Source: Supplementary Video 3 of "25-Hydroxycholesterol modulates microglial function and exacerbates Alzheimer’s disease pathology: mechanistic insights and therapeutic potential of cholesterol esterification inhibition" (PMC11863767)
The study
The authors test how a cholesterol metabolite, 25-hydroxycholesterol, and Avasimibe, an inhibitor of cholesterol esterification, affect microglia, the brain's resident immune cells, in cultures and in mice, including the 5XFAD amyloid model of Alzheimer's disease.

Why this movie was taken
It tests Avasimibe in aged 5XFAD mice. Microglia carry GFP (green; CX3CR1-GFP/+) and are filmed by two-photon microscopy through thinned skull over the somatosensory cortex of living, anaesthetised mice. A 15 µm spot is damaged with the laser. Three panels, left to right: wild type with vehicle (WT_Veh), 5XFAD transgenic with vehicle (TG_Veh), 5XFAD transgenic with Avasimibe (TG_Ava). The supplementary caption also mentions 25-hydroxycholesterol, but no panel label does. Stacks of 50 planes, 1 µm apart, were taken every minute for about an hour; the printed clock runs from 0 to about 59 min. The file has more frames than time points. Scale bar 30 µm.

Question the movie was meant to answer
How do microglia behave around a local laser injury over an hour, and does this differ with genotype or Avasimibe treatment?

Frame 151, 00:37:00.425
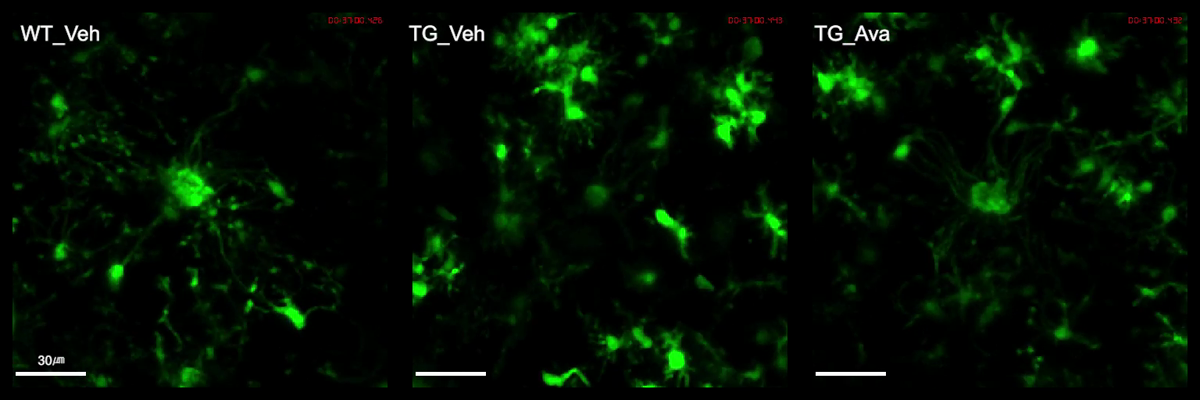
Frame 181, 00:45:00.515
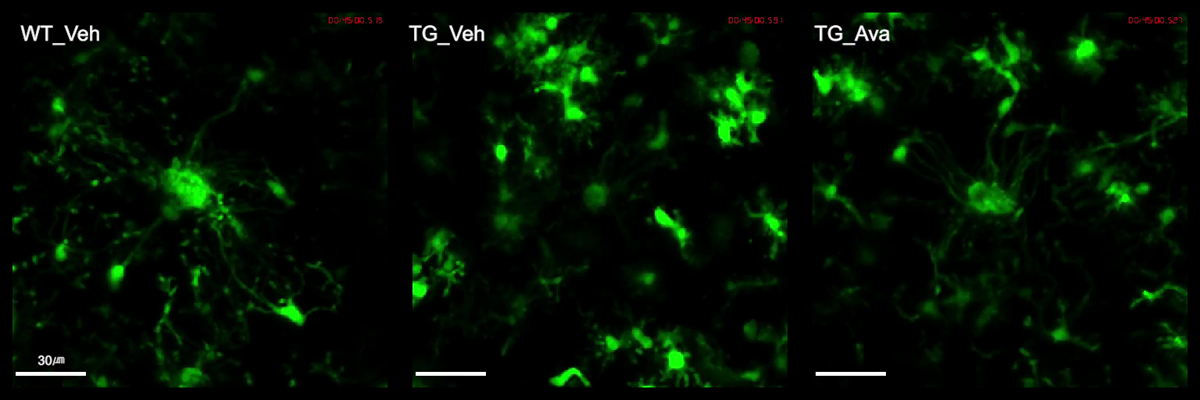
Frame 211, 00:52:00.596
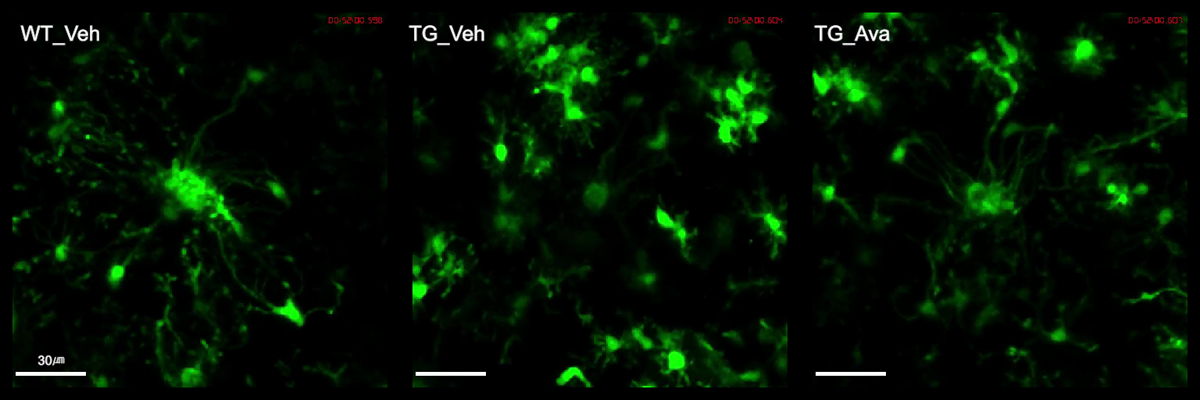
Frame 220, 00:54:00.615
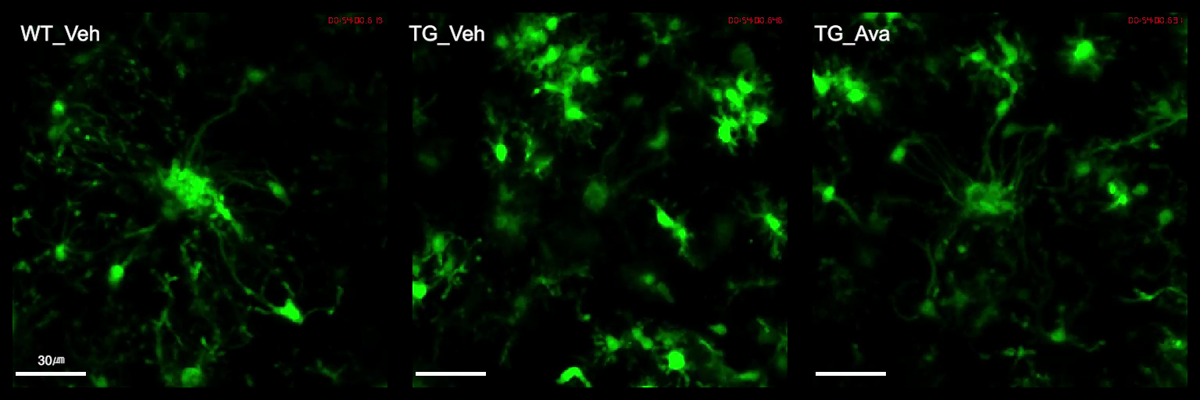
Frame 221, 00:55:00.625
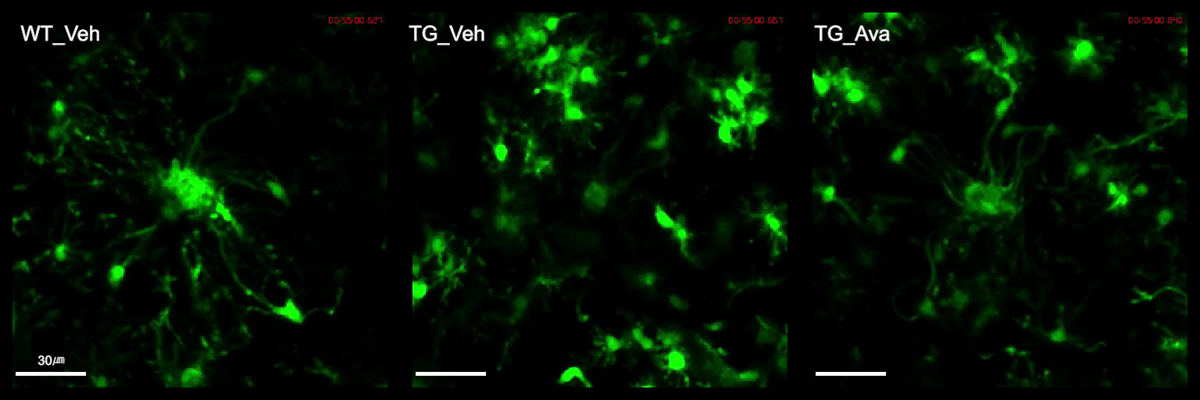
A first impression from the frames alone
A late, one-sided tail of microglial tips grows where the lower end of the first crescent lay, then starts to break up. Seen: the ball is dense by about 15 min, but tips collect on one flank from about 32 min, bead up at 40-45 min and form a tail about 20 µm long by 52 min. The tail starts close to where the first crescent of tips (about 10-13 min) ended on its lower-right side. By 58-59 min the nearly solid tail looks granular again, with small separate beads and one sharp oval bead below it. Established: purine-driven convergence normally centres on the burn. Inference: a second, linear cue may exist, such as a damaged capillary, a dying neurite or a relay from first responders. The late break-up may be the start of release or redistribution.

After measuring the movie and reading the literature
A late second clump beside a brain wound
In one of seven filmed wounds, about half an hour after a laser burn in a normal mouse brain, immune-cell arm tips gathered at a second spot beside the plug already covering the wound and fused into a one-sided tail.

What cannot be tested comes first. The movie is a two-dimensional view of a 50 µm stack with one label, and this is one wound, so depth and cause stay open. The tail is present in 1 of 7 panels; the other six lack a comparable one.

Microglia answer a small laser burn by sending processes to it from all sides. In the wild-type panel this wave arrives in about 15 min and closes into a ball, still nearly round at 30 min (axis ratio 1.24). From about 32 min tips collect on the lower-right flank. A region drawn on the later tail stays at 15-22 grey levels from 10 to 30 min and climbs to 170 by 52 min. No other sector around the ball rises nearly as much. The tail is about 16 µm long.

It is put together from pieces. A bead on a process from the right moves in from 22 to about 18 µm from the ball centre. A bead nearer the ball moves out, from 13 to 16 µm between 34 and 44 min. They fuse by 46-48 min, and other beads join. A tracker run with equal rules on every panel finds the outward bead unprompted, and only 1 such track among 91 in the other six panels. That modestly favours a local focus. Against it, the tracker did not recover the inward bead (0 of 15 inward here), the ball's own edge advances about 1.3 µm in that time, and average flow is weak, with outward flow all round this ball.

Two parts of the original reading fail. The first crescent passed through this place, but nothing bright stayed for 20 min. The late break-up is not supported: mean and graininess are flat to 58 min with a small dip at 59, and the oval bead was there at about 47 min. The far end fades or shortens by about 3 µm. Clipping limits what texture can show.

The vehicle-treated wild type in movie 1 also gathers beads on one flank, but they travel into the ball (mean radius 21 to 14 µm). Ordinary crowding is therefore a close rival.

Fig. 7B prints the same field, with beads and tail visible but unmarked; the paper measures only brightness in a circle. The nearest paper opened describes bulb-tipped convergence on a laser burn (PMC4424843); another reports early repulsion. The late off-centre gathering is what remains, as one case.

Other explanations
1. Queueing or crowding (about 0.37): tips reaching a closed ball stop on its flank and stick together, set by where neighbouring processes lie. For: S1 VEH shows a flank cluster that then moves into the ball; no repeat of the tail in 6 panels fits local accident; ball swelling may push B. Against: B moves further than the ball edge does, and fusion is about 8 µm outside that edge (edge 9.0-10.5 µm at 40-48 min).
2. Obstacle geometry (a form of 1): dark ovals right of and below the ball, with processes bending round one, may channel tips along one gap. Judged by eye; unproven.
3. Projection or focus (about 0.16): 2-D rendering of a 50-µm stack, so tail and ball may lie at different depths or material may rise into view. Against: discrete beads approach and fuse, and the right soma stays at 167-181 grey levels. Not excludable without z.
4. Residue of the first crescent (about 0.02): site near baseline for about 20 min.
5. Duplicate frames, drift, display scaling: excluded as the cause of the shape; clipping limits brightness and texture claims only.

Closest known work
Nearest opened: PMC4424843, passages opened: focal laser injury in mouse cortex; processes near the injury thicken bulbous endings and spread toward it. Same: bulb-tipped inward convergence. Differs: 20-min sessions; no late off-centre cluster in the passages read.
PMC6513965, passages opened: photodamage front by radial profile, centred on the processes' 'apparent attraction point'; in one response type processes are first repelled, then attracted. Same: a precedent for outward motion. Differs: it is early and precedes approach; no second focus in the passages read.
PMC13476746, passages opened by keyword: microglial migration to laser lesions over 72 h; no clustering or asymmetry passage found.
PMC8421455 and PMC10929239: abstract openings only, background.
PMC4323526 (microglial process convergence toward neuronal dendrites, Eyo 2015; title from the reference list): not in the collection, content unchecked; by title the nearest kind of event.
Left as new: only the late, off-centre gathering beside a closed ball, in one wound. Convergence and bulbous tips are known. The literature search was limited to 8 queries.

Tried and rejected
Automated centre-finding first put TG_Veh on a bright neighbouring cell; that run's TG_Veh values were discarded and centres re-set by hand and refined. Rejected: drift, repeated frames, late disintegration (flat CV), persistence of the first crescent, simple extrusion from the ball (separate beads). Bead tracks after about 48 min merge and are not used. The spindle was not tracked reliably; its shortening is an edge measurement only. Optical flow underestimates bead speeds and is used only for sign. The all-panel tracker missed bead A's approach, and gave few tracks in the two TG panels (1 and 2 at threshold 40), so those panels say little about bead direction. Vessel involvement not testable. A check failed on a module name.

